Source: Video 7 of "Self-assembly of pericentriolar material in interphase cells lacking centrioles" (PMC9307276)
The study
The authors remove centrioles from human RPE1 cells with the PLK4 inhibitor centrinone B, and test how proteins of the pericentriolar material (PCM, the material that normally surrounds centrioles) and microtubules are organised in interphase without them.

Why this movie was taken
It tests the role of one PCM protein, pericentrin, in cells that also lack AKAP450 (a Golgi protein that recruits PCM; printed label 'AKAP9 KO'). CAMSAP2, which stabilises microtubule minus ends, is not knocked out. Pericentrin is depleted by siRNA (label 'siPCNT'). Green: stably expressed GFP-CDK5RAP2, a PCM protein. Red: microtubules, labelled overnight with 100 nM SiR-tubulin. Single panel, live imaging. The cell is filmed for about 3 min (2 s interval), then 10 µM nocodazole, a microtubule-depolymerising drug, is added; it is washed out at about 23 min. The printed clock (h:min:s) runs from 00:00:00 to 00:52:26. Scale bar 5 µm.

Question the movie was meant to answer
With pericentrin depleted, how are GFP-CDK5RAP2 and microtubules distributed before, during and after nocodazole treatment?

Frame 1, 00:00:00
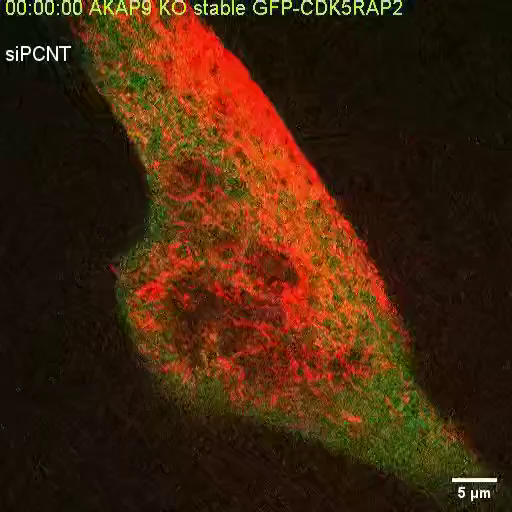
This is an RPE1 cell, in a study where centrinone B blocks PLK4 so that centrioles are lost. Normally centrioles gather PCM: pericentrin and CDK5RAP2 bind each other, and CDK5RAP2 helps activate γ-tubulin complexes, which nucleate microtubules. The Golgi offers a second platform through AKAP450, which is missing here. CAMSAP2 is still present and can stabilise free minus ends, so microtubules can persist without an organising centre. With pericentrin depleted too, the experiment asks whether CDK5RAP2 can still cluster and focus microtubules. Nocodazole will strip the polymer away, and washout will show where it regrows.

Before the drug, the cell has plenty of microtubules but no evident common origin for them. SiR-tubulin shows a dense band along one long edge and a tangle of short, curved filaments elsewhere, some bending around rounded, microtubule-poor regions that are probably the nucleus or large vesicles. GFP-CDK5RAP2 is spread through the cytoplasm as a grainy haze, clearest in the tapering end where microtubules are sparse, and no compact focus stands out. This fits pericentrin being needed to gather CDK5RAP2, though a small cluster could be hidden under the intense tubulin signal or lie outside this plane or field, and a single cell without a control cannot prove it.

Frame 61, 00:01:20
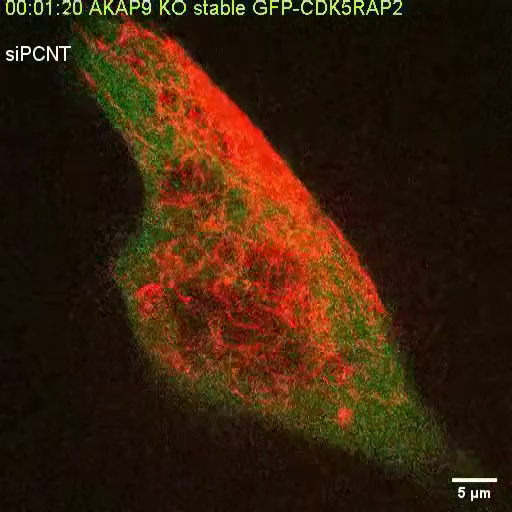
The microtubule network is still remodelling without a shared centre, and the drug has not yet been added. Individual SiR-tubulin filaments bend and change arrangement within tens of seconds, probably through growth, shrinkage and motor-driven sliding. Near the lower margin, microtubules gather over about 40 s into a small, bright knot that persists. GFP-CDK5RAP2 is not visibly enriched there, so the knot is more likely a local buckle or bundle than a new organising centre.

The cell also narrows progressively: its dense-band edge moves inward by about 2 µm and the tapering end draws back, while the opposite concave margin barely moves. Actomyosin contraction could do this, but focus drift could contribute, since some microtubule-poor regions now show filaments across them. As the band thins, more CDK5RAP2 becomes visible between filaments, still as a haze without a compact cluster. That modestly strengthens the case for dispersed PCM, though the band could still mask one.

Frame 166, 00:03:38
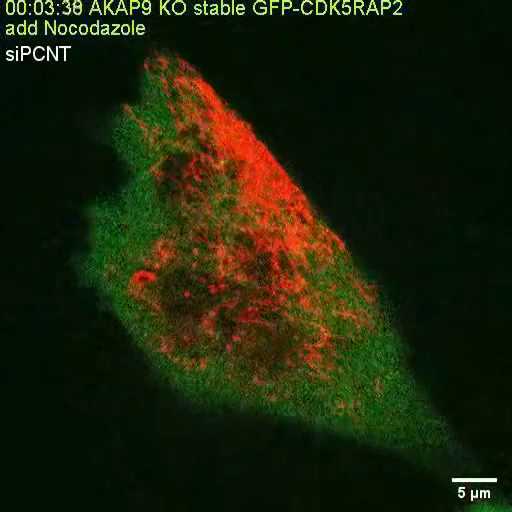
Nocodazole is now taking the microtubule network apart. By binding free tubulin, it stops microtubules regrowing after they shrink. The network is still dense when the drug label appears, just before 03:02. Over the next half minute filaments break into short pieces and dots, and the band thins and becomes patchy. The band and a curled bundle near the concave margin outlast the rest, probably because they are dense or stable; taxane-like SiR-tubulin may help. The lower knot largely vanishes, supporting a polymer bundle rather than an organising centre.

Most CDK5RAP2 remains a diffuse haze as the masking polymer clears. The exception is a single speck about 0.5 µm across beside the upper rounded region, glimpsed at about 01:30 and 02:40 and distinct by 03:30. It may be a small PCM cluster that survived pericentrin depletion, but no filaments radiate from it. The overall brightening of CDK5RAP2 is not evidence of new protein, because the channel balance shifts at drug addition.

The end carrying the band's tip, opposite the tail, begins to draw back, while the once-concave margin, already bulging before the drug, pushes out microtubule-poor lobes. Depolymerisation releases GEF-H1 and activates RhoA in other cells (PMC7399486), which may be accelerating this change.

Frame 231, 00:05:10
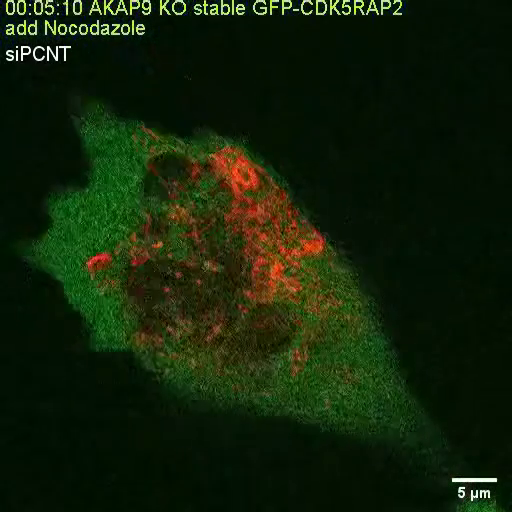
The remaining microtubules are still disappearing while the cell shifts its mass toward the lobed side. The former band loses polymer steadily, breaking into short, tangled filaments, and by 05:10 its upper end has been squeezed into a small ring-shaped bundle. The curled bundle near the lobes barely shortens and is carried outward about 5 µm. The central rounded regions move about 4 µm the same way, so the bundle is probably drug-resistant and moving passively with the cell's contents.

The band-tip end has drawn back roughly 8 µm, fastest after about 04:40, as the lobes advance by about 6 µm. Contraction at one end pushing cytoplasm and nucleus into a weaker side would explain this, in line with the proposed RhoA activation; separate actin-driven protrusion could contribute.

CDK5RAP2 fills the lobes evenly, as expected of a soluble pool, and is low in the rounded regions, which now look sharper. The CDK5RAP2 speck beside the upper one stays in view through most of the interval, drifting a couple of micrometres with its surroundings until it dims after about 04:50. It is therefore a real, small structure, but it stays alone, does not grow and gathers no microtubules as the tubulin signal clears.

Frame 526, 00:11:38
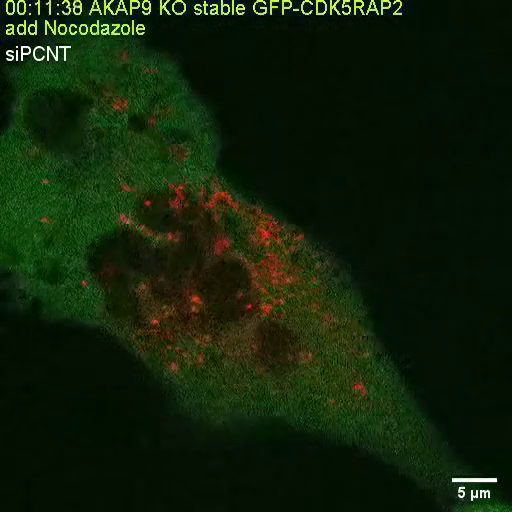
Nocodazole has now removed nearly all the filamentous network, leaving scattered fragments and dots. The ring-shaped bundle is gone by 06:14, and the former band thins and breaks up through 11:38. The curled bundle near the lobes straightens into a short rod that is still bright at 08:16, drops out within seconds and is back by 09:20, so it slips in and out of the focal plane rather than simply depolymerising. The surviving dots could be stable microtubule stubs, although SiR dye held in vesicles would look similar.

The lobes pause, then swell into one broad, smooth protrusion after about 07:18. At the same time, faint blebs filled with CDK5RAP2 cytoplasm bulge from the former band's flank and are mostly gone by about 09:20. Blebbing points to raised pressure from a contracting cortex, as in other cells treated with microtubule-depolymerising drugs (PMC7339229). A rounded, microtubule-poor body travels about 14 µm into the protrusion, while the central rounded regions shift by only 2–3 µm. Bulk cytoplasmic flow explains this better than microtubule transport, and the body's independent movement favours a large vesicle over the main nucleus.

CDK5RAP2 fills the protrusion evenly. One faint speck appears near the tail-side flank between about 07:44 and 09:14, then is lost. By contrast, in the study's AKAP450-knockout cell without pericentrin siRNA, many bright, compact CDK5RAP2 clusters survive nocodazole.

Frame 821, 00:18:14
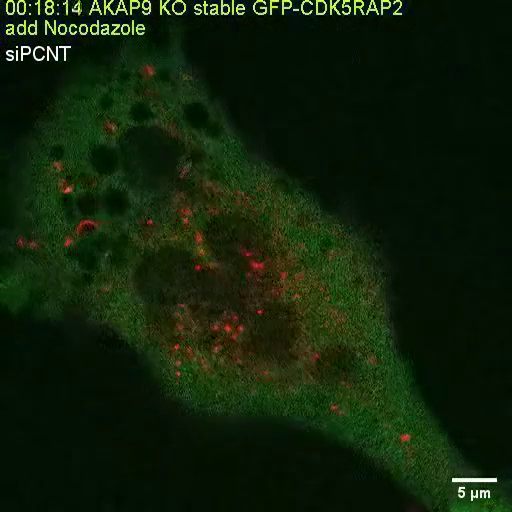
The cell's contents are now moving back out of the protrusion toward the tail. After about 12:46, the large, rounded body returns roughly 12 µm toward the cell centre. The central rounded regions move about 6 µm in the same direction, and a tubulin dot moves about 7 µm into the tail, while the cell's lower margin stays nearly fixed. The neck at the protrusion's base fills out, and the opposite flank and tail widen. The body's extra displacement and the fixed margin point to bulk flow inside the cell rather than movement of the whole cell. With so little polymer left, actomyosin contraction is the probable driver.

From about 13:50, CDK5RAP2-free vacuoles of about 1–3 µm become prominent in the protrusion, perhaps swollen endosomes or macropinosomes, though flow may carry some into focus.

The last fragments of the former band disperse. A bright rod appears at about 13:46 and curls into an arc by 18:14, probably buckled by the flow. It is probably the earlier rod returning to focus, which would make it a long-lived, drug-resistant bundle.

CDK5RAP2 remains mostly a haze. One or two submicron specks overlap tubulin dots in the cleft between the central rounded regions, clearest between about 13:20 and 16:00. They may be small perinuclear PCM clusters, but they neither grow nor merge.

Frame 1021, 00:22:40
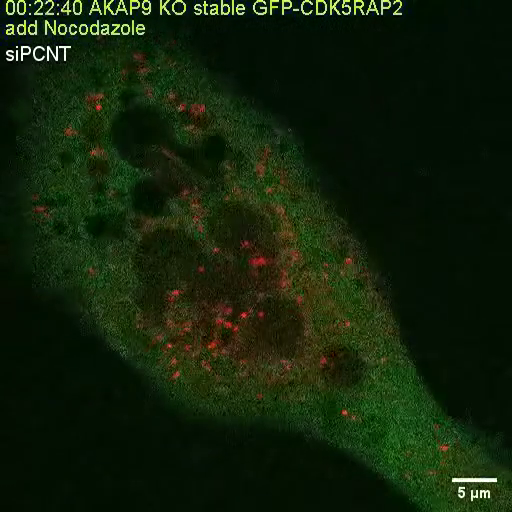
The cell is still without a microtubule network and is rounding into a broad oval as its cytoplasm redistributes. The far edge of the lobed side withdraws while the neck's flank bulges outward by about 6 µm, erasing most of the waist. A tubulin dot moves another 4–5 µm along the tail, so flow in that direction continues, probably driven by actomyosin, although the central rounded regions have almost stopped moving.

Vacuoles are also remodelling. Two neighbours, each about 3 µm across, give way to a single, larger one shortly before 19:12, probably by fusion, though a change of focus could mimic this. The large, mobile body darkens until it is nearly as empty as these vacuoles and clearly darker than the central rounded regions, further favouring a vacuole over nucleus.

The tubulin arc disappears around the same time, by depolymerising or leaving focus. Central dots persist, and a faint streak beside the large body is too isolated to mean regrowth. CDK5RAP2 stays dispersed, with only a faint submicron speck recurring beside a tubulin dot in the cleft between the central regions. This is the near-polymer-free baseline before washout.

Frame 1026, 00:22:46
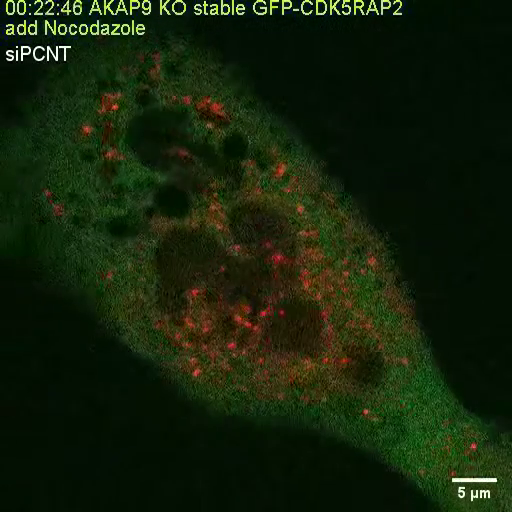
The cell still has no microtubule network, and these six seconds are too short to show recovery. Nearly all structures, vacuoles and tubulin dots included, move together by about 2 µm. Such rigid motion is not cytoplasmic flow; the dish probably shifted, perhaps as the washout was being prepared, although the label still reads nocodazole. A dot in the tail moves about 1 µm further than the cell body, so some flow or stretching toward the tail may continue.

More small SiR-tubulin puncta become visible between the central rounded regions and the flank, and around the lower cytoplasm. They appear almost at once, with no filaments growing from them, while the cell's edges blur, so a slightly different focal plane is likelier than renewed nucleation. Short stubs there could nevertheless serve as seeds later.

GFP-CDK5RAP2 remains diffuse. Its weak, grainy overlap with tubulin beside the central regions forms no compact cluster, so no organising centre is evident before regrowth.

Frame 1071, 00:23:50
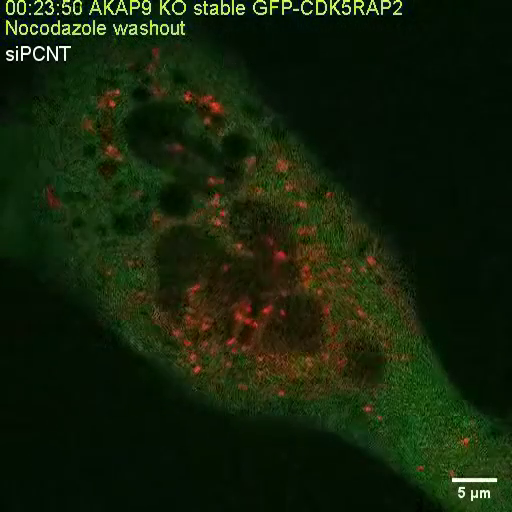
The cell has just entered washout, and its microtubules have not visibly regrown. The label changes between 23:18 and 23:22, so nocodazole has had at most about 30 s to leave. Its binding to tubulin is reversible, but free tubulin must recover before nucleation and elongation can resume.

SiR-tubulin still marks scattered dots and short rods, with no aster and no filaments extending from them. The short, curved pieces among the central rounded regions were already distinct by 22:56, before washout, so they are residual or refocused structures rather than new growth. From 23:28, puncta sharpen in the gap between the vacuoles and the central regions, and a spot near the lobed edge looks more rod-like by 23:50. These could be the first elongating seeds, but such small changes could equally reflect focus.

The cell's outline is nearly stable, and a tail dot drifts back only about 1 µm, so the earlier tailward flow has paused. CDK5RAP2 remains mostly diffuse. A submicron speck shares a spot with a tubulin dot in the cleft between the central regions, but it is too faint and isolated to mark a clear future nucleation site.

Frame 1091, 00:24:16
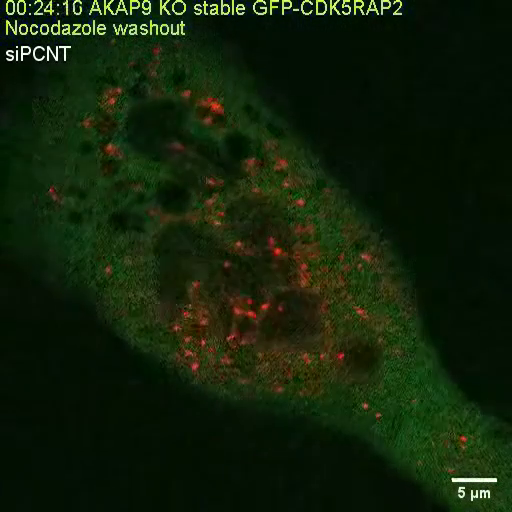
The cell is still in the lag before visible microtubule regrowth, within about a minute of the washout label. Nocodazole probably has yet to clear enough to restore the free tubulin needed for nucleation and elongation. SiR-tubulin remains mostly in separate dots and short rods, with no aster or spreading network. A punctum beside the small rounded body near the tail becomes distinct by 24:00 and persists, but it does not lengthen, so it could be a seed or a stub brought into focus. A faint streak of tubulin, about 5 µm long, between the vacuoles and the central rounded regions is the best candidate for early elongation, though part of it was already present. The spot near the lobed edge that had looked rod-like shows no sustained growth, which weakens the earlier suggestion that it was an elongating seed.

GFP-CDK5RAP2 stays mostly diffuse, and the faint speck in the cleft between the central regions gathers no filaments while it remains visible, until about 24:10. The disappearance of the whole CDK5RAP2 signal at 23:54 and its return by 24:00 is too fast and complete for protein loss; it reflects a momentary imaging dropout.

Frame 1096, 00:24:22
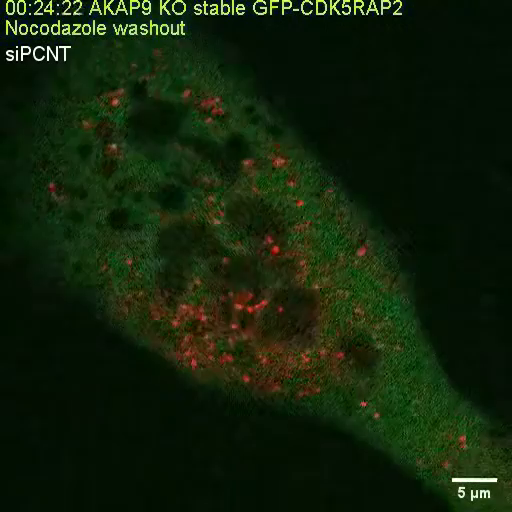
The cell still shows no established microtubule regrowth, and most of the change over these six seconds probably comes from a shift in focal depth. The sharp SiR-tubulin puncta briefly give way to a broad, blurred signal around the lower central rounded regions, then many familiar ones return in place, including the short rods beside the largest of these regions. Stubs would not dissolve and re-form in the same spots so fast.

More puncta now crowd the cytoplasm between those regions and the lower flank, where extra ones also appeared at 22:46, so this is probably a population lying at a slightly different depth. New, short seeds are possible, since microtubules elsewhere can grow 1–2 µm in six seconds, but no filament extends from them. The faint streak near the vacuoles has not lengthened, which weakens it as a sign of regrowth.

CDK5RAP2 looks brighter along the opposite flank but remains mainly a haze. A few faint, submicron specks stand out where tubulin dots lie, including one near the vacuoles. They may be small clusters at this depth, but none is large or gathers the puncta around it.

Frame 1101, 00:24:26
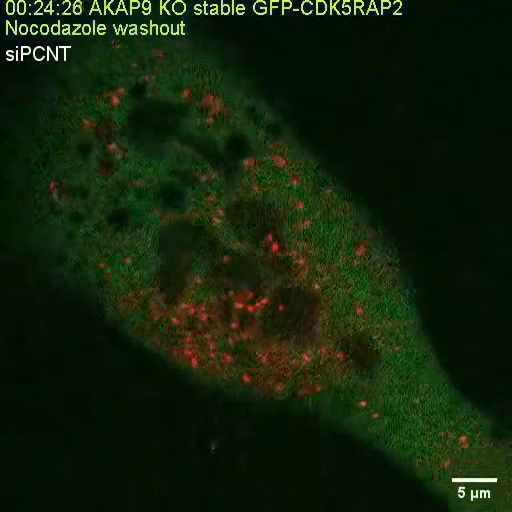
The cell remains in the lag before visible microtubule regrowth, which is unsurprising only about a minute after the washout label and four seconds after the last view. The short SiR-tubulin rods beside the largest central rounded region and the paired dots above them keep their shapes and positions. The puncta crowding the lower flank also persist, so they are real structures rather than a momentary flicker, but none sends out a filament. Growing microtubules in other cells could add roughly a micrometre in this time, so clear elongation from many seeds should be starting to show. Its absence suggests that residual nocodazole still limits free tubulin, or that these dots are not growth-competent ends, for example dye held in vesicles.

GFP-CDK5RAP2 is mainly a haze of unchanged intensity. Faint, submicron specks still coincide with a few tubulin dots, near the vacuoles and beside the largest central region, but none is large or surrounded by filaments.

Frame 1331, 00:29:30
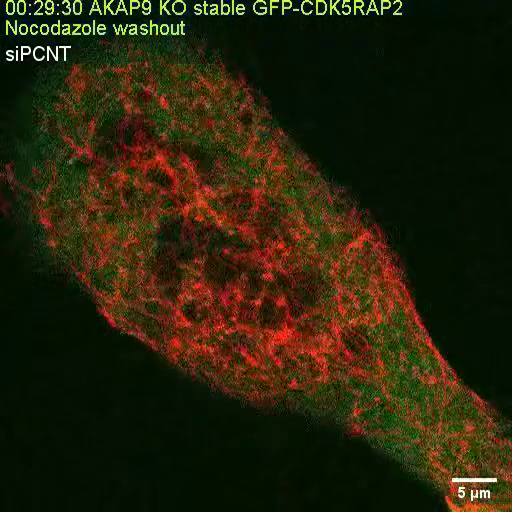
The cell is rebuilding its microtubule network from many places at once, with no single aster, as the nocodazole leaves and free tubulin recovers. SiR-tubulin shows mainly dots and short rods at first; puncta multiply from about 26:30, including in the tail. Polymer then rises sharply: short filaments are scattered through the cytoplasm by 27:50, and by 29:30 a dense mesh reaches the lobed edge and the tail, with microtubules lining both flanks. Such a lag followed by a cell-wide rise fits drug clearance, then dispersed nucleation and elongation. CAMSAP2 could stabilise the free minus ends, though this movie cannot show that.

The gap between the vacuoles and central regions may be a favoured site. Tubulin dots there become a short rod by 26:14, and a prominent bundle later runs through, so I may have dismissed the earlier streak too soon. CDK5RAP2 is enriched with that rod, most distinctly at about 26:30, then over a broader patch, but filaments do not radiate from it.

A separate CDK5RAP2 speck, about 0.5 µm across, appears between the large vacuole and the neck's flank at about 27:34 and is distinct from 28:26 through 29:30, also without an aster. Elsewhere CDK5RAP2 is a haze, increasingly masked by polymer. Small clusters may thus form or survive, but regrowth across the cell does not require a large, compact centre.

Meanwhile the large vacuole stretches into a comma shape, as a soft, fluid compartment could.

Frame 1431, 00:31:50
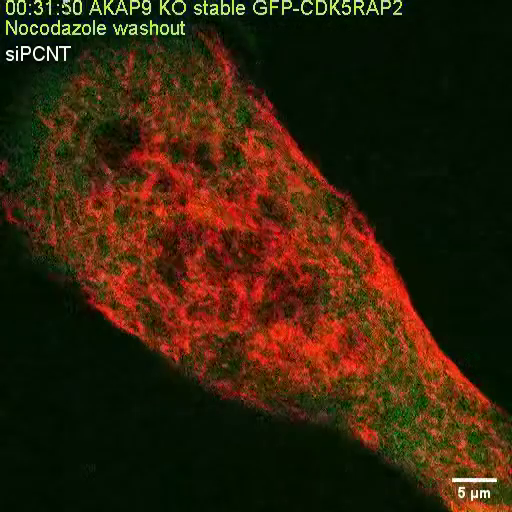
The cell's microtubules are now elongating and bundling, turning the scattered mesh of regrowth into a dense, organised network. The clearest gain is along the flank leading into the tail: thin edge filaments at 29:30 thicken into a continuous band from about 30:40, and by 31:50 microtubules also line the far corner of that flank. Growing ends probably meet the membrane, bend along it and bundle, so cell shape can order microtubules without a central organiser. A similar edge band existed before the drug.

Microtubules also become denser beneath the central rounded regions and in the gap beside them, and some now appear across these regions, through growth above or below them or a focus change. The outline shifts little.

CDK5RAP2's overlap with tubulin in that gap persists throughout, slightly strengthening the case for local enrichment. Yet it is a broad patch a few micrometres long, and filaments run past it rather than radiating from it. No compact PCM focus or aster is evident.

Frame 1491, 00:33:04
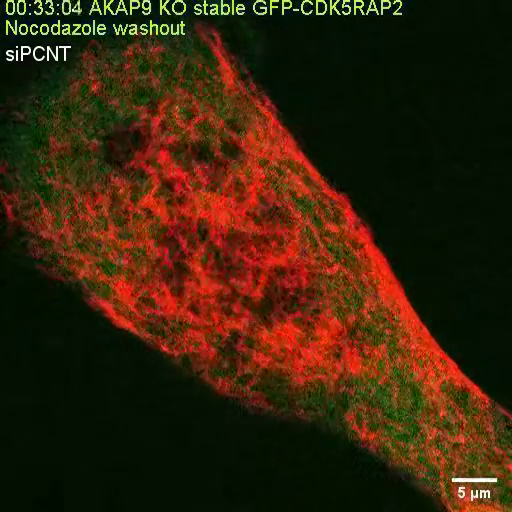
The cell's regrown microtubules are now bundling along its long axis while continuing to remodel inside. The flank band, previously thick mainly near the tail, extends toward the lobed side, and by 33:04 dense SiR-tubulin lines most of that flank, with a few long filaments running roughly parallel inside it. This supports alignment by the cell edge, perhaps helped by crosslinkers and motors.

Between the central rounded regions, a bundle about 5 µm long sharpens around 32:26, then becomes less distinct by 32:54 as finer filaments cross these regions. Sliding, bending or focus drift could explain this better than loss of the bundle. Microtubules thin out near the lobed edge, leaving a rim of CDK5RAP2-containing cytoplasm, so polymer is not increasing everywhere; retraction or a focus change is possible.

CDK5RAP2's overlap with tubulin in the gap persists to 32:54 but is less distinct by 33:04, which weakens the case for a stable cluster. No aster has formed.

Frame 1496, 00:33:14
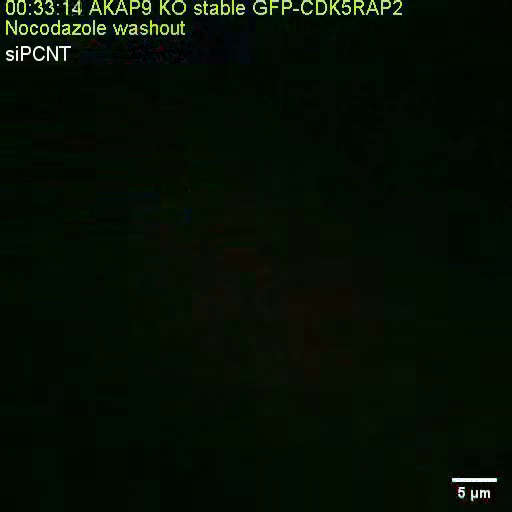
The cell most likely keeps its regrown microtubule network through these ten seconds, although its state at 33:14 cannot be seen because both signals drop out together. This is an imaging dropout: nocodazole needed minutes to clear most of the polymer, and it left the GFP-CDK5RAP2 haze in place, so no depolymerisation would remove both markers within four seconds.

At 33:10, the last readable view, the SiR-tubulin band still lines the flank into the tail, and microtubules remain dense in the gap between the vacuoles and the central rounded regions. The central rounded region nearest the tail looks clearer of filaments than at 33:04, and the fine filaments inside the flank are less distinct. Microtubules could slide or shrink a little in six seconds, but a small focus shift explains both changes more simply.

CDK5RAP2 is still a haze between the microtubules at 33:10, with no compact cluster or aster.

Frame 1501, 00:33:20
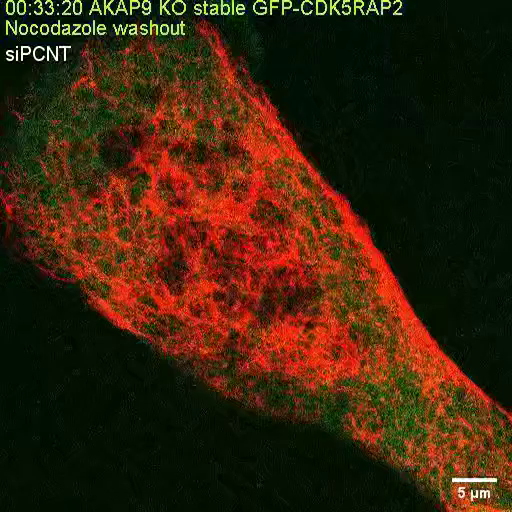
The cell still has its dense, regrown microtubule network, which confirms that the loss of both signals at 33:14 was an imaging dropout. At 33:20 the SiR-tubulin band again lines the flank without a break from the lobed side into the tail, and microtubules still crowd the gap beside the central rounded regions and the cytoplasm below them. Regrowth from scratch took minutes, so an array this extensive could not have been rebuilt in six seconds.

The network keeps its two patterns: aligned bundles along the cell edges, including a shorter one on the opposite flank, and a tangled mesh inside. This fits ordering by cell shape and bundling, with no shared origin for the filaments.

GFP-CDK5RAP2 is also back as a grainy haze, clearest at the lobed rim and where the tail begins, both poorer in microtubules. Some overlap with tubulin remains in the gap, but it is broad, and the intense tubulin signal could hide a small cluster. No compact focus or aster is evident.

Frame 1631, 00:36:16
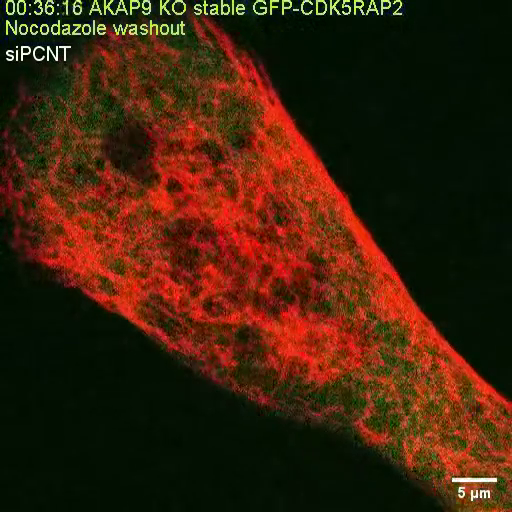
The cell is consolidating its regrown microtubules along its edges, giving it a network ordered by shape rather than by a centre. The SiR-tubulin band on the tail-side flank widens, mainly toward the lobed side, while that edge straightens and bulges out by about 1–2 µm. Strands splay from its lobed end from about 34:46, as if bundles were separating there. The opposite flank gains a longer, more continuous band, and filaments refill the lobed rim by 36:16, so the earlier thinning there was temporary or focal. Growing ends guided along the membrane, with crosslinkers and motors, probably explain this.

Inside, microtubules curve around pockets 1–2 µm wide that are probably organelles, and partly cover the central rounded regions. The large vacuole, about 5 µm, stands out again, so it outlasted regrowth.

GFP-CDK5RAP2 remains a haze. Its overlap with tubulin in the gap is now barely distinguishable, which weakens my earlier case for local enrichment. A broader CDK5RAP2 patch near the flank lies where microtubules are sparse, with none radiating from it, so it looks like unmasked cytoplasm.

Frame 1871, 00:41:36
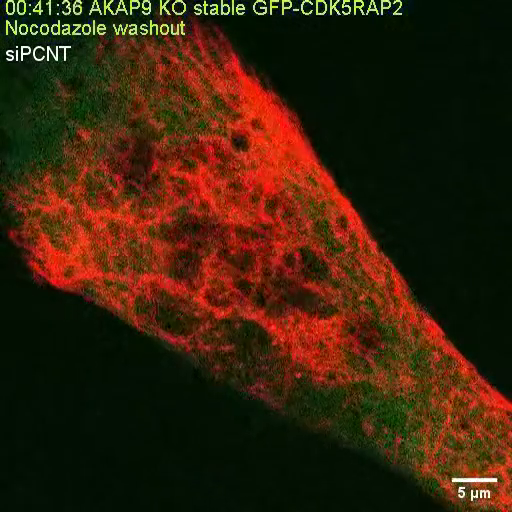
The cell is redistributing its microtubules into two dense zones, at the far corner of the lobed side and along the tail-side flank, so the array is becoming uneven without gaining a centre. From about 38:02 SiR-tubulin filaments withdraw from the lobed rim between these zones, and by 38:56 a clear boundary separates them from a smooth area still filled with GFP-CDK5RAP2. The corner thickens by 39:50 and stays dense. The flank band broadens at its lobed end, with splayed strands, but thins toward the tail. Sweeping by actin retrograde flow or contraction, or local shrinkage, could clear the rim; its blurred edge means tilt or focus may contribute.

The opposite flank's band also breaks up, so its earlier consolidation was temporary. A bundle from the corner now runs inward, around microtubule-poor pockets. The large vacuole looks smaller and less distinct, perhaps overlain by filaments or slightly out of focus.

CDK5RAP2 forms no compact focus even where the rim is nearly microtubule-free, so masking cannot explain its absence there.

